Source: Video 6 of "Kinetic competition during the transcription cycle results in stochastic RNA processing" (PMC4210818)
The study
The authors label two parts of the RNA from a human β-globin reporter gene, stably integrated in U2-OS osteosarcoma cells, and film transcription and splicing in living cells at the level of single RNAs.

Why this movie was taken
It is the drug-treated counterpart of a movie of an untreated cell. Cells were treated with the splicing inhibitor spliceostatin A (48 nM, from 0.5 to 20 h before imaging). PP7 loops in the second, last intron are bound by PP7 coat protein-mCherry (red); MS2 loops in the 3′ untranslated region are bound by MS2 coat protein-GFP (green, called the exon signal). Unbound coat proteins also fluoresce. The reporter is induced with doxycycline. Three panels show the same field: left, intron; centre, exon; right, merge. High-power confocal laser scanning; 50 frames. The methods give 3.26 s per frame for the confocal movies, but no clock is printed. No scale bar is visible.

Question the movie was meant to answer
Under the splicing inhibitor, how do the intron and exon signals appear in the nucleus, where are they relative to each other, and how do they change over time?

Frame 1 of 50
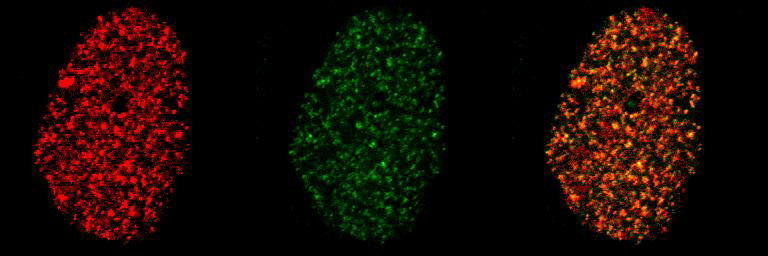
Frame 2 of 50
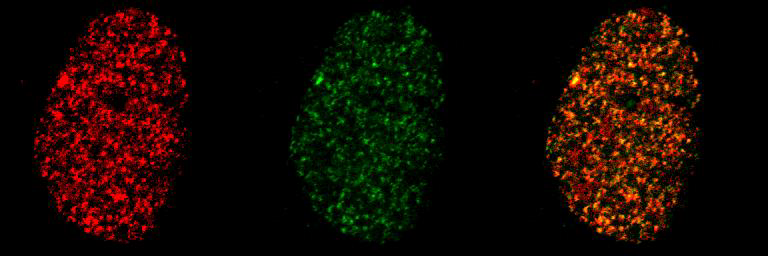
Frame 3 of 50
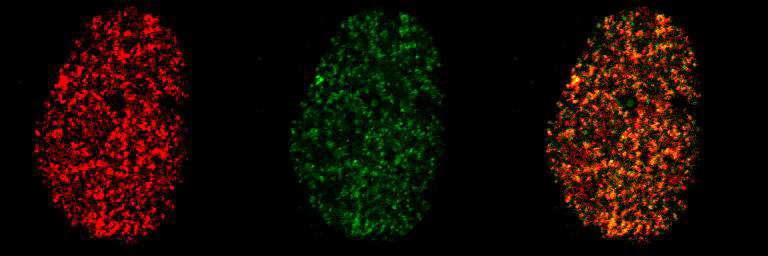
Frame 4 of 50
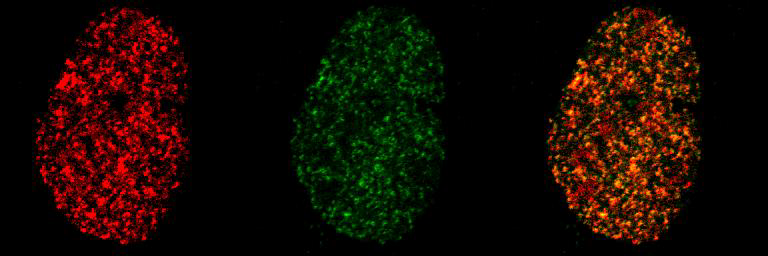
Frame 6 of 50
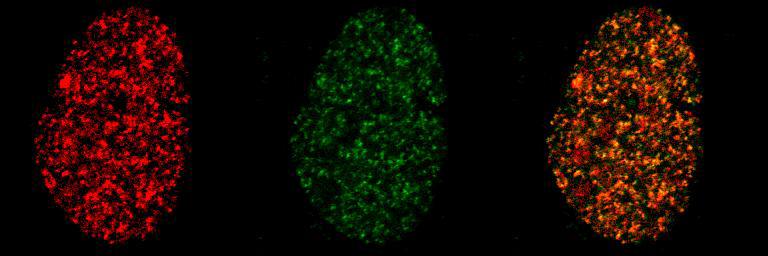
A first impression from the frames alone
Intron and 3′ end signals travel together through the nucleoplasm: RNA appears to be released unspliced and to stay mobile. Seen: PP7 and MS2 puncta fill the nucleus and overlap widely in the merge. The notes put pairing of the brightest PP7 puncta at about 60%, against about 14% by chance, both early and late. The pattern is almost entirely replaced every interval, while the edge focus does not visibly grow. Known: spliceostatin A blocks SF3b, and excised intron is normally degraded fast. Inference: unspliced RNA is not held at the gene by any strict splicing checkpoint. It leaves with its intron and diffuses widely, so splicing and release look separable.

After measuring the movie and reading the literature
Spliceostatin cell: mobile RNA still carries its intron
In one cell treated with a splicing blocker, the tag on an intron and the tag on the end of the same gene's message sit together across the nucleus in all 50 frames and change places together, so mobile RNA there still has its intron, which is what the authors made the movie to show.

What could not be tested comes first. Only one spliceostatin movie exists here, no RNA was seen leaving the gene, and the spots are too dense to follow or count singly. The movie shows labels moving together, not release, and the drug as cause comes from the paper's other data.

In that one cell the observation is solid. In 50 of 50 frames the intron pattern matches the exon pattern of its own frame (0.66-0.73) and no other frame (at most 0.08); 1,764 of 2,500 bright intron peaks have an exon partner, against 218 after a time shift. Each colour is itself replaced within one frame, and mirror and rotation controls give nothing. In one untreated cell, 351 of 2,500 pair against 240 by shift, with pairing highest beside the gene (0.28, against 0.07-0.10 farther away), whereas in the treated cell it is uniform.

Leakage between colours does not explain it: red bleaches while green contrast stays constant, and bright green spots in the untreated cell carry little red. Some results limit the claim. Twenty-nine per cent of intron peaks lack a partner by the strict rule, although most of these have raised green, and the two colours of the edge focus correlate only after slow trends are removed. So a minority of free introns, particles with several RNAs, and the identity of the focus all stay open.

The explanation is that RNA leaves with its intron and diffuses. The paper says so: the Video 6 legend, the text, and the flat treated curve in Figure 4C. RNA FISH on beta-globin minigenes showed unspliced RNA spread through the nucleus under the same drug in 2011. Nothing biological is left as new.

The first reader's further step, that no strict checkpoint holds RNA at the gene, goes beyond this movie. In a related system a splicing-dependent hold at the gene vanishes when splicing is inhibited, so the drug may remove the checkpoint it was meant to test. In the paper's own fits to treated cells, a model with a release checkpoint scores slightly better than the independent model, while two others score best; the authors keep three models after fitting. Their case for no checkpoint is stated for untreated cells too, where unspliced RNA is seen diffusing near the gene (a check for models, checks for imaging).

Verdict: observation confirmed in one cell; mobile intron-containing RNA well supported; release inferred; checkpoint claim untested here; already the declared result of the movie.

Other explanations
1. Channel bleed-through: about 2%. Against: red contrast falls 44.8 to 27.7 while green stays 16.6-17.0; in Video 5, said to be imaged identically, green contrast of 14-15 brings a red-per-green slope of only 0.06-0.11, against 1.15-1.93 here. For: no single-label control movie.
2. Fixed shared nuclear texture: about 1%; it would persist, but correlation is near 0 one frame later.
3. Chance in a crowded nucleus: excluded by shifts, mirror and rotation.
4. Mixed population with some free introns or spliced messages: open; 29% of red peaks are unpaired, but most of those carry raised green, so a large separate pool is unlikely.
5. Particles with several RNAs: not excluded.
6. RNA released before filming: likely for most and compatible with the main explanation.

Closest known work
Nearest: PMC4210818 (source, opened) states the same observation and conclusion; nothing biological is left as new, only our frame-shift, pairing and bleed-through numbers for one movie. PMC3019111 (2011, opened): beta-globin minigenes; SSA leaves unspliced pre-mRNA through the nucleus and in speckles by RNA FISH and relieves slow kinetics at the six-exon gene; fixed cells for the intron. PMC6901260 (2019, opened): related U2OS lines; Pladienolide B spreads introns through nucleus and speckles and removes the release delay; argues normal release waits for splicing. PMC10997330 (2024, opened): pladienolide B gives dispersal for 7 of 16 genes, compartments for 3, no change for 6. PMC4010461 (2014, opened): U4 block, stable pre-mRNA in nucleoplasm and chromatin fractions.

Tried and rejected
Bleed-through, fixed texture, crowding, panel misalignment and duplicate frames were tested and rejected. The rising red focus ratio (2.9 to 5.3) was rejected as growth: the untreated cell does likewise (2.3 to 4.4) as background bleaches. Gradient of pairing with distance in Video 6: none found, while the same measure finds one in Video 5. Colour correlation at the focus: absent raw, present only after detrending, so not used as proof. Checks stopped early and were not used. Export could not be judged: both movies display near zero outside the nucleus.

